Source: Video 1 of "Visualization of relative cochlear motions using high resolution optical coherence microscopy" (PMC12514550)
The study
The authors use Doppler optical coherence microscopy to image excised gerbil cochleae (3-5 weeks old, turns intact, in artificial perilymph) and measure nanometre-scale motion while a piezo-driven probe vibrates the stapes.

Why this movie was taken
It shows one cross-section of the apical cochlear partition as a whole, in the frame of the apparatus. Stimulus: 275 Hz sinusoid, about 87 dB SPL equivalent. There is one grayscale panel and no dye; brightness is reflectivity. It is not a live recording: amplitude and phase were measured point by point, smoothed over neighbouring pixels, magnified 150 times and replayed slowly. Only motion along the optical axis (presumably vertical here) is shown. The paper identifies the basilar membrane, tunnel of Corti, inner pillar cell, outer hair cells, tectorial membrane, inner sulcus and Reissner's membrane in this section, but the frames carry no labels. Measurement pixel spacing 2 × 2 µm; no scale bar or clock. The file has 250 frames, about 64 distinct, so it probably loops.

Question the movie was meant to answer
How do the different parts of the partition move, in size and timing, during stapes stimulation?

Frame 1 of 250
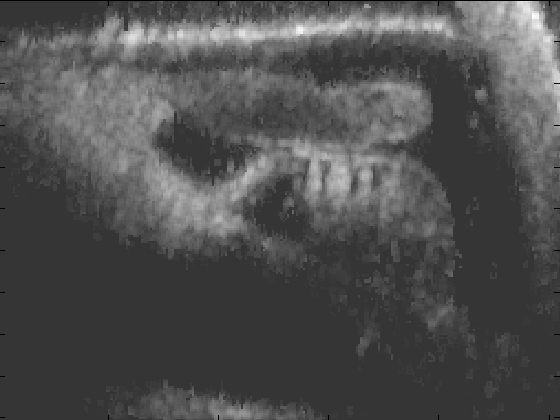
The apical organ of Corti is a mechanical converter: it turns a pressure difference across the cochlear partition into bending of hair bundles. Reissner's membrane, the thin reflective sheet on top, roofs scala media. Beneath it the tectorial membrane extends from the spiral limbus as a thick gel lobe with a rounded free edge, over the fluid-filled inner sulcus. Its underside lies very close to the hair cells' apical surface, with a gap clear only near the outer margin. The inner pillar cell slants along the modiolar side of the dark tunnel of Corti, three reflective columns beyond it are the outer hair cell rows, and the rounded outer flank is probably Hensen's cells. The basilar membrane runs faintly below the tunnel.

Normally, stapes motion drives fluid, the basilar membrane moves transversely, and the organ pivots so that shear against the tectorial membrane deflects the bundles, gating transduction. In vivo, outer hair cells feed force back; in this excised cochlea the endocochlear potential should be lost, so the response is probably largely passive.

The layers look intact, with the tunnel open. One frame is a single phase of the 275 Hz cycle and cannot reveal displacement or rest position. Later frames can show whether these parts differ in amplitude or timing along the optical axis; radial shear itself will not be visible.

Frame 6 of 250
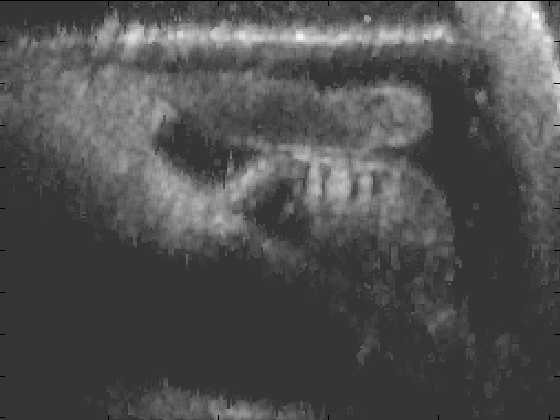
The partition is swinging from scala vestibuli toward scala tympani, as one half of its response to the oscillating stapes. Reissner's membrane leads in size: its lateral half, bowed away from the organ earlier, drops until the sheet is nearly flat, while its modiolar part moves far less. It starts slowly and then speeds up, which suggests that it was near a turning point at the start.

The outer hair cell rows and the tectorial membrane's free lobe also descend, each by about half as much. Their starts differ: the hair cells and Reissner's membrane cover about half or more of their drop before the lobe has covered a third of its own. The space between lobe and organ therefore widens slightly, by less than one 2 µm measurement step. The limbus and lateral wall hold still, so the preparation is not drifting as a whole.

Reissner's membrane is only two cell layers thick, so its large excursion probably reflects high compliance. The endolymph below it, being nearly incompressible, must be displaced with the organ or flow along the duct. The 150-fold magnification exaggerates the narrowing above the tectorial membrane. Whether the lobe's late start is a lasting lag needs the turning points.

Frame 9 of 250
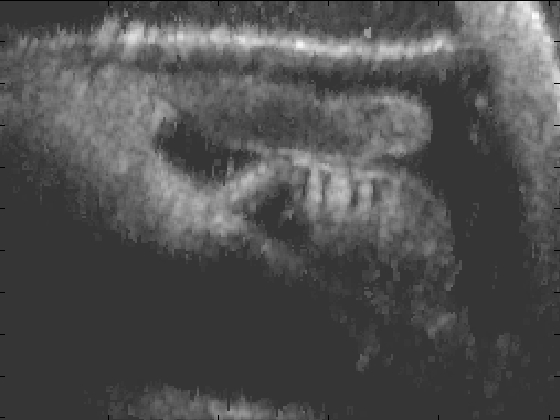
The partition keeps moving toward scala tympani, and the organ of Corti now appears to pivot about its modiolar edge rather than sink evenly. The foot of the inner pillar cell barely moves and its head drops only slightly, while the outer hair cells descend further, the outermost row clearly more than the innermost, so their apical surface tilts down laterally. This fits a basilar membrane anchored at the spiral lamina, with a fairly stiff pillar arch carrying the hair cells.

The tectorial membrane bends likewise: its limbal end is nearly still while its free lobe drops by about as much as the outer hair cells, keeping the space between them nearly constant. In the classical model, this tilt would shear the bundles in the inhibitory direction, but no shear is measured here.

Reissner's membrane still moves most, its lateral half passing from flat to sagging without visible slowing. No part has reversed yet, so timing differences remain unresolved.

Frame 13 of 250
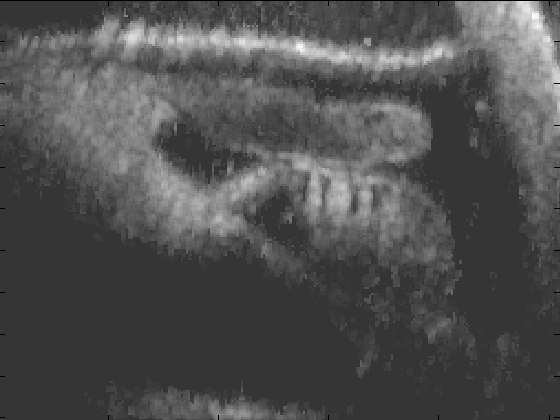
The partition is completing its swing toward scala tympani and slows as it nears the end of its travel; no part has clearly turned back. Reissner's membrane drops only about half as far in the second half of the interval as in the first. A sinusoid slows like this near its turning point, so the membrane is close to its lowest position. Its lateral half now hangs in a deeper sag and rises steeply to its nearly still lateral wall attachment, as expected of a compliant sheet fixed at both margins.

The tilt of the organ of Corti also grows: the outermost outer hair cells sink further than the innermost, while the inner pillar foot stays almost still. The hair cell columns keep their length within the resolution here, so this looks like carriage by the pivoting organ rather than visible compression. They slow as well, as does the tectorial membrane's free lobe, which follows them closely with the gap near its outer margin little changed. That suggests close mechanical or viscous coupling. Any phase lag is best judged when the parts reverse.

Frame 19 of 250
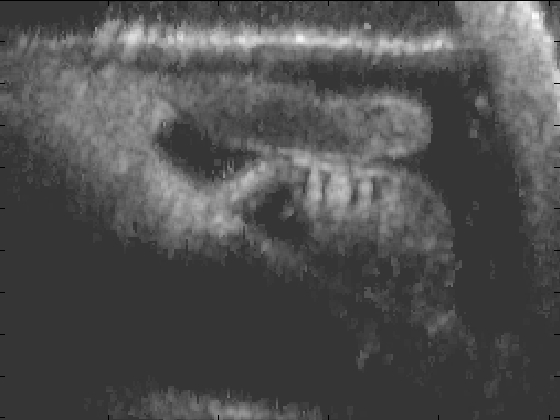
The partition has reversed and is moving back toward scala vestibuli, as an oscillating drive requires; whether the pressure across it changes sign at this moment is not reported. Reissner's membrane lingers in its deepest sag at the start, then rises faster until its lateral half is almost flat.

The outer hair cells lift off their lowest position with Reissner's membrane. The tectorial membrane's free lobe turns slightly later: it is still at least as low as at the start of the interval when the others have begun to rise. By the end, Reissner's membrane and the outermost hair cells have each regained almost 40% of their full travel, the lobe a little over a quarter. The offset is small, so the parts move broadly in phase, but it sets the lobe apart from the cells beneath it. Drag or viscoelasticity of the gel could cause this.

The inner pillar foot stays almost still, so the organ is un-tilting about the same modiolar edge, and the outer hair cell columns keep their length. Classically, this direction of motion shears bundles toward excitation, but that shear is not measured here.

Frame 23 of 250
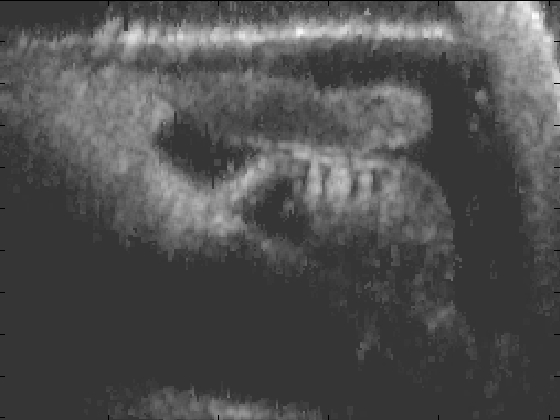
The partition is still moving toward scala vestibuli and passes through the fast, middle part of the return swing. Reissner's membrane's lateral half rises by similar amounts in each half of the interval, going from a slight sag through flat to a gentle outward bow, and ends well past its midpoint.

The organ of Corti un-tilts in step. The outermost outer hair cells rise more than the innermost, and the inner pillar foot hardly moves, so the same modiolar pivot serves both directions. The tectorial membrane's free lobe rises about 70% as far as Reissner's membrane and further than the outermost hair cells, catching up after its later turn, while the outer gap stays about the same.

Because Reissner's membrane moves further than the structures below it, endolymph is probably redistributed within or along the duct. No part has reversed, so this phase does not test the lobe's small lag.

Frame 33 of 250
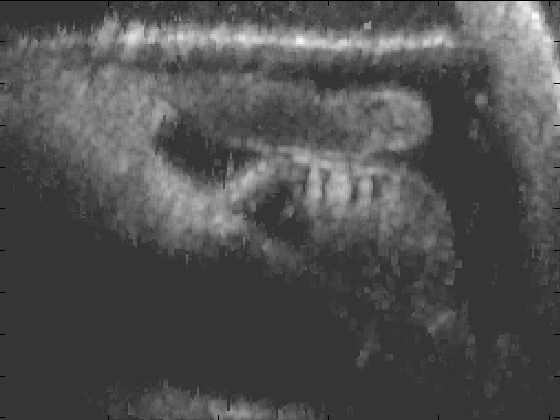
The partition has passed its turning point on the scala vestibuli side and is swinging back toward scala tympani, having completed its first full cycle within this interval. Reissner's membrane bows outward a little further, slows, then drops faster through flat into a slight sag. Its turns fall half a cycle apart, with similar pacing on both sides, as expected of a replayed sinusoid.

The outer hair cells rise, pause and descend with Reissner's membrane: each ends lower than it began by about 30% of its own full travel. The tectorial membrane's free lobe ends less than 20% of its travel below its start, because it crests later. The lobe therefore lags the hair cells as well as Reissner's membrane, perhaps because the gel is held back by viscous drag or its own viscoelasticity.

The lag slightly widens the space between the lobe and the organ on this downward swing, by about one measurement step, so the two are closely but not rigidly coupled. Classically, the bundles would pass from excitatory toward inhibitory shear, unmeasured here.

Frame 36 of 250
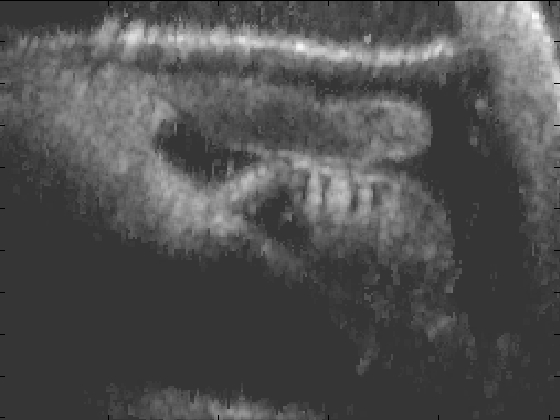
The partition moves from the fast middle part of its swing toward scala tympani into the slowing part, repeating the movement seen at the start of the cycle. Reissner's membrane deepens from a slight to a clear sag laterally, with both margins nearly still. The organ of Corti tilts again about its modiolar edge: the outermost outer hair cells sink further than the innermost, and the inner pillar foot hardly moves. This repeated pattern favours a fixed pivot rather than drift, although the replay is sinusoidal by construction.

The tectorial membrane's free lobe drops about 70% as far as Reissner's membrane here. It falls further than the outer hair cells, mainly because it extends further laterally: the organ's outer flank directly beneath it drops about as much. Any narrowing of the outer gap is within the resolution. All parts cover about 40% of their own travel together, so this phase does not show the lobe's lag.

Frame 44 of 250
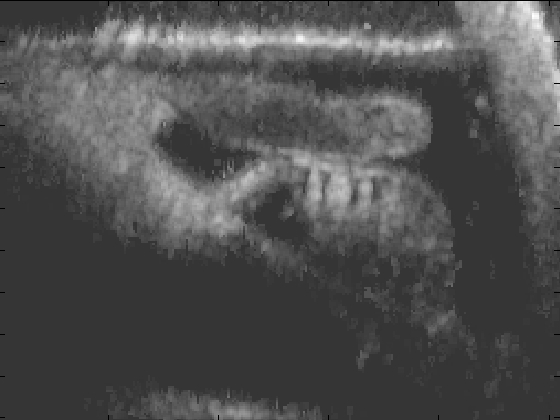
The partition reverses on its scala tympani side and starts back toward scala vestibuli. Reissner's membrane sags only slightly further, lingers there, then rises quickly until its lateral half is almost flat.

The outer hair cells dip, pause and rise with it: late in the interval both are already above their starting level, when the tectorial membrane's free lobe has only just returned to its own. By the end Reissner's membrane and the outermost hair cells have each risen by about 30% of their full travel, the lobe by about 15%. The lobe is thus late relative to both, as it was at the opposite turn. The hair cells carry no such delay, so it arises in the lobe or in its coupling to the organ, where fluid drag, mass or gel viscoelasticity could act.

Over the interval Reissner's membrane rises clearly further than the lobe, so the endolymph space between them reopens. The inner pillar foot stays almost still, consistent with the same modiolar pivot.

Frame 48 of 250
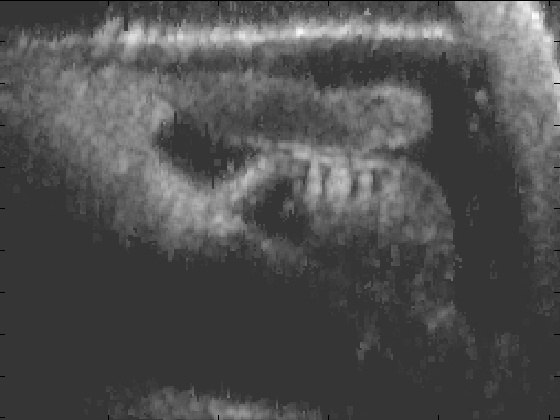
The partition is crossing the fast, middle part of its swing toward scala vestibuli, with all the moving parts going the same way. Reissner's membrane rises by similar steps through the interval: its lateral half passes from a slight sag through flat to a slight outward bow, while its modiolar part moves far less.

The organ of Corti un-tilts about the same modiolar edge. The inner pillar head rises while its foot hardly moves, and the outermost outer hair cells rise further than the innermost. The tectorial membrane's free lobe rises slightly further than those outermost cells because it reaches further laterally; the organ's outer flank, directly beneath the lobe's edge, rises about as far. Any change in the outer gap is within the resolution.

The lobe covers roughly 70% of Reissner's membrane's excursion here, so endolymph is still probably redistributed. Each part covers about 40% of its own travel, so the lobe's small lag at the turns cannot be tested in this phase.

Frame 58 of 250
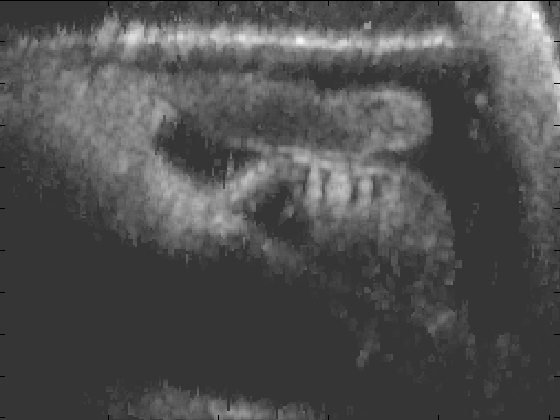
The partition reaches its scala vestibuli turning point and swings back toward scala tympani. Reissner's membrane bows outward further, slows at its highest point, then falls through flat into a slight lateral sag.

The outer hair cells crest with it and are already clearly descending when the tectorial membrane's free lobe has barely left its highest position. By the end Reissner's membrane and the outermost hair cells are each about 30% of their own travel below their starting level, the lobe less than 20%. The lobe's net drop is only about a third of Reissner's, against about 70% on the rising swing. A delayed lobe gives this imbalance. Since the hair cells keep time with Reissner's membrane, the delay belongs to the lobe or to its coupling with the organ; fluid drag, mass or gel viscoelasticity could cause it.

The lag widens the space beneath the lobe slightly on this downward swing, by about one measurement step. The inner pillar foot stays almost still, so the modiolar pivot still holds.

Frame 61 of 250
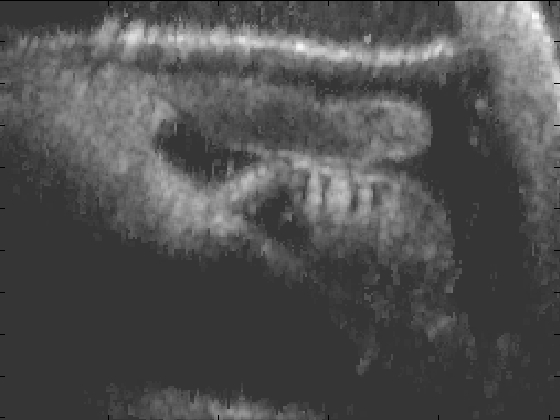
The partition continues its swing toward scala tympani, now through the fast part and beginning to slow as it nears the next reversal. Reissner's membrane deepens from a slight to a clear lateral sag, dropping further in the first half of the interval than in the second, while its margins hold nearly still.

The tectorial membrane's free lobe now falls roughly 70% as far as Reissner's membrane, compared with about a third over the previous interval. A lobe that turns slightly later starts slowly and then catches up like this. The outer hair cells need no such catching up, since they left the turn with Reissner's membrane. The cause of the lobe's lag, perhaps fluid drag, mass or the gel's viscoelasticity, remains a guess.

The outer hair cells descend with the lobe but somewhat less, without visible shortening. Any narrowing of the outer gap is too small to trust. The inner pillar foot barely moves, so the organ again tilts about its modiolar edge.

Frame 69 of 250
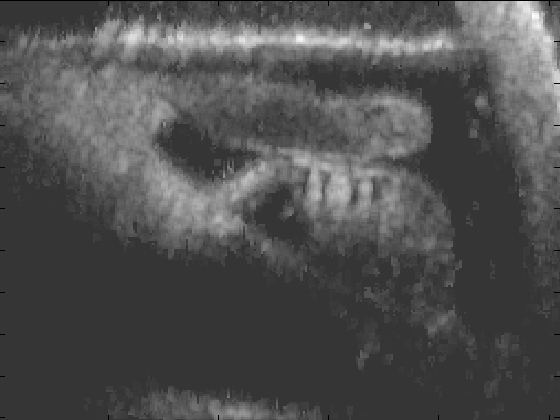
The partition completes its swing toward scala tympani and turns back toward scala vestibuli. Reissner's membrane sags only a little further, pauses, then rises at increasing speed until its lateral half is nearly flat. It was therefore already slowing at the previous note.

The outer hair cells also dip slightly and turn with Reissner's membrane, each ending about 30% of its own travel above its start. The tectorial membrane's free lobe dips further, is still near its lowest when the others have begun to rise, and regains only about 15% of its travel. The space between Reissner's membrane and the lobe widens again, so endolymph is probably drawn back into it. The hair cell columns show no clear change in length, and the inner pillar foot stays almost still.

This fits a slight lag of the lobe behind both the hair cells and Reissner's membrane. Every cycle replays the same fitted amplitude and phase, so the repeats are not independent evidence; that the lag appears at both turns, with opposite directions of motion, makes a tracking bias less likely.

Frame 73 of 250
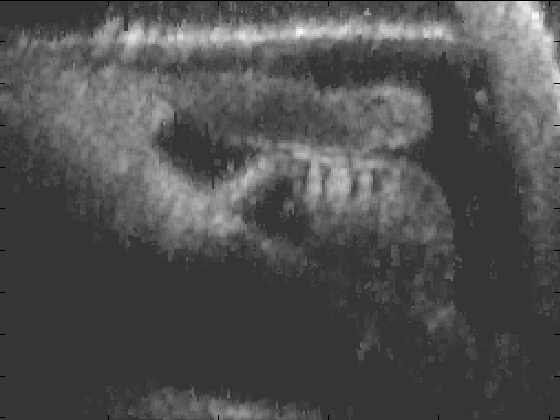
The partition is sweeping through the middle of its swing toward scala vestibuli, with all the moving parts going the same way. Reissner's membrane rises in two similar steps, and its lateral half passes from nearly flat to a slight outward bow. The tectorial membrane's free lobe also rises steadily, by about 70% as much, having caught up from its slower start after the reversal. That is compatible with its slight lag, but adds no independent evidence.

The organ of Corti un-tilts about its modiolar edge: the inner pillar foot stays nearly still and the outermost outer hair cells rise most, without visible lengthening. The lobe rises slightly further than they do, as does the organ's outer flank beneath it, so the outer gap hardly changes.

Matching phases recur exactly every 25 frames, but many frames are duplicates: one cycle has only 15 different states. At 275 Hz each state is therefore 24° of phase, or about 0.24 ms. Lags smaller than that are hard to judge by eye, and have to be read from the course of the whole cycle.

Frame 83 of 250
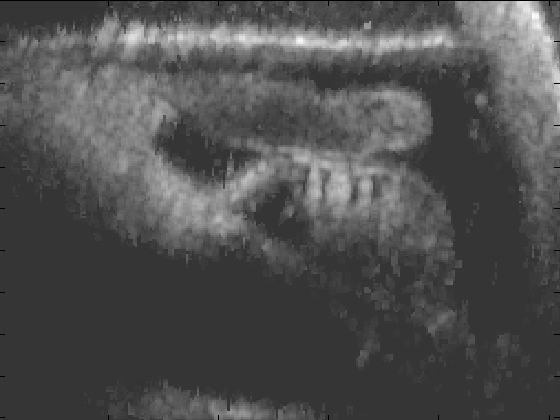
The partition tops out on its scala vestibuli side and heads back toward scala tympani. Reissner's membrane bows outward a little more, pauses, then drops at increasing speed through flat into a slight lateral sag. The outer hair cells crest and turn down with it, each ending about 30% of its own travel below its start. The tectorial membrane's free lobe crests later and ends less than 20% of its travel below its own, so the space beneath it opens slightly. The inner pillar foot hardly moves, so the modiolar pivot still holds.

Because Reissner's membrane falls further and slightly ahead of the lobe, the endolymph-filled space between them clearly narrows. That fluid probably shifts laterally or along the duct, which a single section cannot distinguish. The movement matches the turn one cycle earlier, so it adds no independent evidence of a lag.

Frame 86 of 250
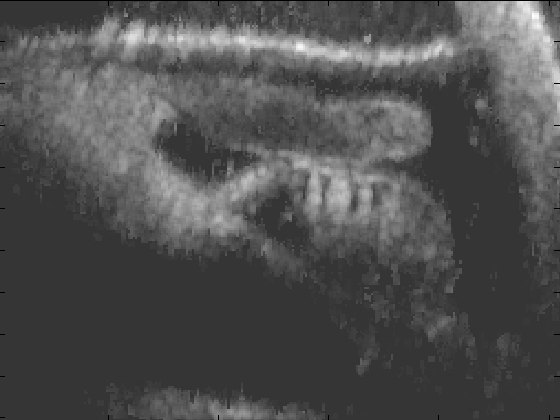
The partition is still moving toward scala tympani, now through the later part of the swing. Reissner's membrane deepens from a slight to a clear lateral sag, with both margins nearly fixed, as a compliant sheet would. The tectorial membrane's free lobe drops roughly 70% as far, much more than over the preceding turn, so the endolymph space between them keeps narrowing but more slowly.

The organ of Corti tilts again about its modiolar edge: the outermost outer hair cells sink further than the innermost, the inner pillar foot barely moves, and the columns keep their length. The outer gap hardly changes.

The lobe, the hair cells and Reissner's membrane each cover about 40% of their own travel, and at least half of that in the first step. The lobe shows no distinctly later motion here, so this phase neither supports nor excludes its lag: a small delay displaces a part least visibly from the others' pace in mid-swing.

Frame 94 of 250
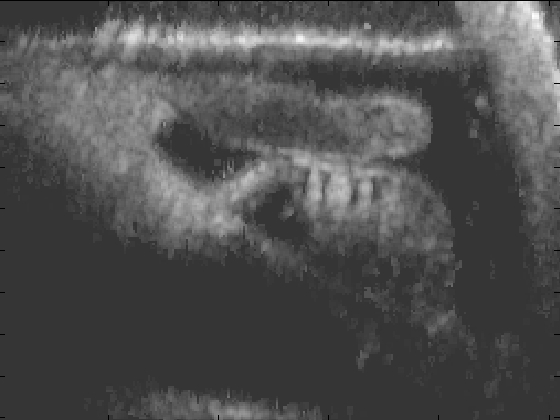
The partition reaches its scala tympani turn and starts back toward scala vestibuli. Reissner's membrane sags slightly further, turns, then rises with growing speed until its lateral half is almost flat. The outer hair cells turn with it, keeping their length: both end about 30% of their own travel above their start. The tectorial membrane's free lobe dips further and is still near its lowest when they are already climbing; it regains only about 15% of its travel. The endolymph space between lobe and Reissner's membrane therefore reopens. The inner pillar foot hardly moves.

This matches the same turn one cycle earlier and adds no independent evidence for the lag. Because the hair cells keep time with the most mobile part of Reissner's membrane, the delay points to the tectorial lobe and its coupling rather than to Reissner's membrane alone. In other work Reissner's membrane can carry its own waves (PMC4083418), but one cross-section cannot show whether that happens here.

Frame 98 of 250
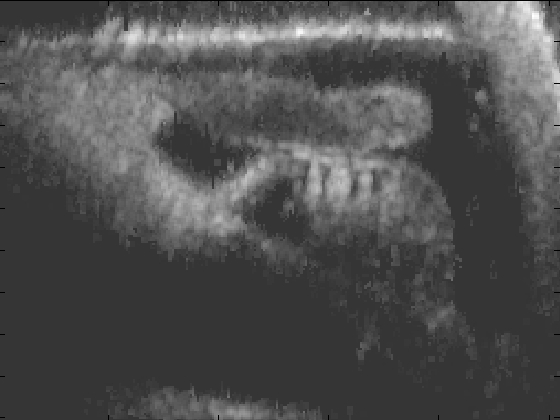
The partition is in the fast part of its swing toward scala vestibuli, with all the moving parts going the same way. Reissner's membrane's lateral half rises from nearly flat to a slight outward bow while its margins hold, and the tectorial membrane's free lobe rises about 70% as far. The organ of Corti un-tilts about its modiolar edge: the outermost outer hair cells rise more than the innermost, without visible lengthening.

The lobe rises a little more than those outermost cells, but no more than the organ's outer flank directly beneath its edge. The space under the lobe stays near its narrowest throughout: a lobe that lags is closer to the organ on the rising swing and further from it on the falling one. The change is only about one measurement step either way. If real, it would push endolymph out of the outer subtectorial space and draw it back once per cycle. What such flow does to inner hair cell bundles, which are not resolved here, is debated: in guinea pig they appear embedded in the tectorial membrane (PMC8110531). This matches the same phase one cycle earlier.

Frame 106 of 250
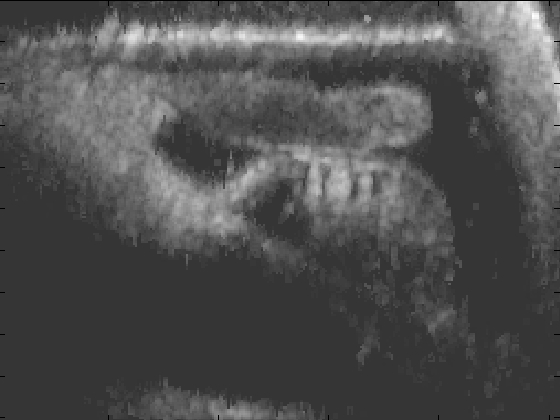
The partition crests on its scala vestibuli side and starts back toward scala tympani. Reissner's membrane bows outward slightly more, pauses, then falls faster until its lateral half is almost flat, below where it began. The outer hair cells also end below their start, by about 10% of their travel, much like Reissner's membrane. Only the tectorial membrane's free lobe ends at its starting level.

A part that ends where it began has crested midway through the interval, whereas Reissner's membrane and the hair cells, ending lower, must have crested earlier. The order therefore does not depend on their different amplitudes. The lobe's delay is less than half a replay step, about 10° or 0.1 ms behind the outermost hair cells, and this is the same fitted cycle again.

The hair cell columns keep their length and the inner pillar foot stays nearly still. The space beneath the lobe changes from near its narrowest to slightly open as the organ starts down first, so endolymph may be drawn in beneath the lobe at this turn, though the change is close to one measurement step.

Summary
The apical organ of Corti turns an alternating drive into tilt, which normally shears hair bundles against the tectorial membrane. The partition swung repeatedly between scala vestibuli and scala tympani, exactly 25 frames per cycle (3.6 ms at 275 Hz), with 15 different states per cycle (24° each). Frames 23 and 48 show the same state one cycle apart. Turns on the scala tympani side fell within frames 13-19, 36-44, 61-69 and 86-94; turns on the scala vestibuli side within 23-33, 48-58, 73-83 and 98-106. Pressure is not shown, so its timing against these turns is unknown.

Reissner's membrane moved most, its lateral half passing from outward bow (frame 1) to sag (frame 83). The organ pivoted about the nearly still inner pillar foot, so the outermost outer hair cells moved more than the innermost. The tectorial membrane's free lobe followed closely but slightly late. The limbus and lateral wall stayed fixed. The response is probably largely passive: excised gerbil organs moved essentially in phase and rotated about limbus and spiral lamina in other work (PMC9653280). Repeats are one fitted cycle, not evidence of biological stability.

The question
The movie answers this largely. Relative to Reissner's membrane at its most mobile point (100%), the lobe's edge and the organ's outer flank beneath it moved about 70%, the outermost outer hair cells 55%, the innermost 40%, the inner pillar head 30% and the pillar foot almost nothing. If the finest display pixels are the 2 µm measurement spacing, Reissner's peak amplitude is roughly 0.12 µm.

Motion is broadly in phase, with two small departures. The tectorial lobe lags the outermost outer hair cells by about 10° (0.1 ms), while the tectorial membrane nearer the limbus does not measurably lag. Frame 106 shows it: Reissner's membrane and the hair cells lie lower than in rising frame 23, the lobe does not. Reissner's membrane also varies across its width: its middle leads the hair cells by about 10°, its most mobile lateral part moves with them, and its lateral edge trails slightly. Pillar head, hair cells and outer flank share one timing within about 3°. The basilar membrane is too faint to assign securely, and radial shear cannot be read.

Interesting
1. The tectorial lobe lags the hair cells it covers, so the space beneath it is widest in mid-fall (frame 33) and narrowest in mid-rise (frame 44). That timing follows velocity, which suggests viscous drag or gel viscoelasticity. Confidence: high for the lag in this record, low for the cause. Test: map the lag against frequency and fluid viscosity, and repeat in mutants with altered tectorial membranes.

2. Reissner's membrane moves mainly in its lateral half (frames 1, 83), and its timing changes by about 15° across that half. Its compliance, tension or attachment may vary across its width, or it may respond partly independently of the organ, with endolymph moving along the duct. Off-axis viewing could also contribute. Confidence: high for the pattern, low for the cause. Test: image from several angles and longitudinal positions, and measure local stiffness.

3. The lobe rises further than the outermost hair cells (frames 44-48), but the organ's flank beneath it rises as far. Any pumping of subtectorial fluid would therefore come from the timing difference rather than from a larger lobe movement. Confidence: moderate; the gap changes by only about one to two measurement steps. Test: measure lobe and organ in two dimensions, with the inner hair cell bundles resolved.

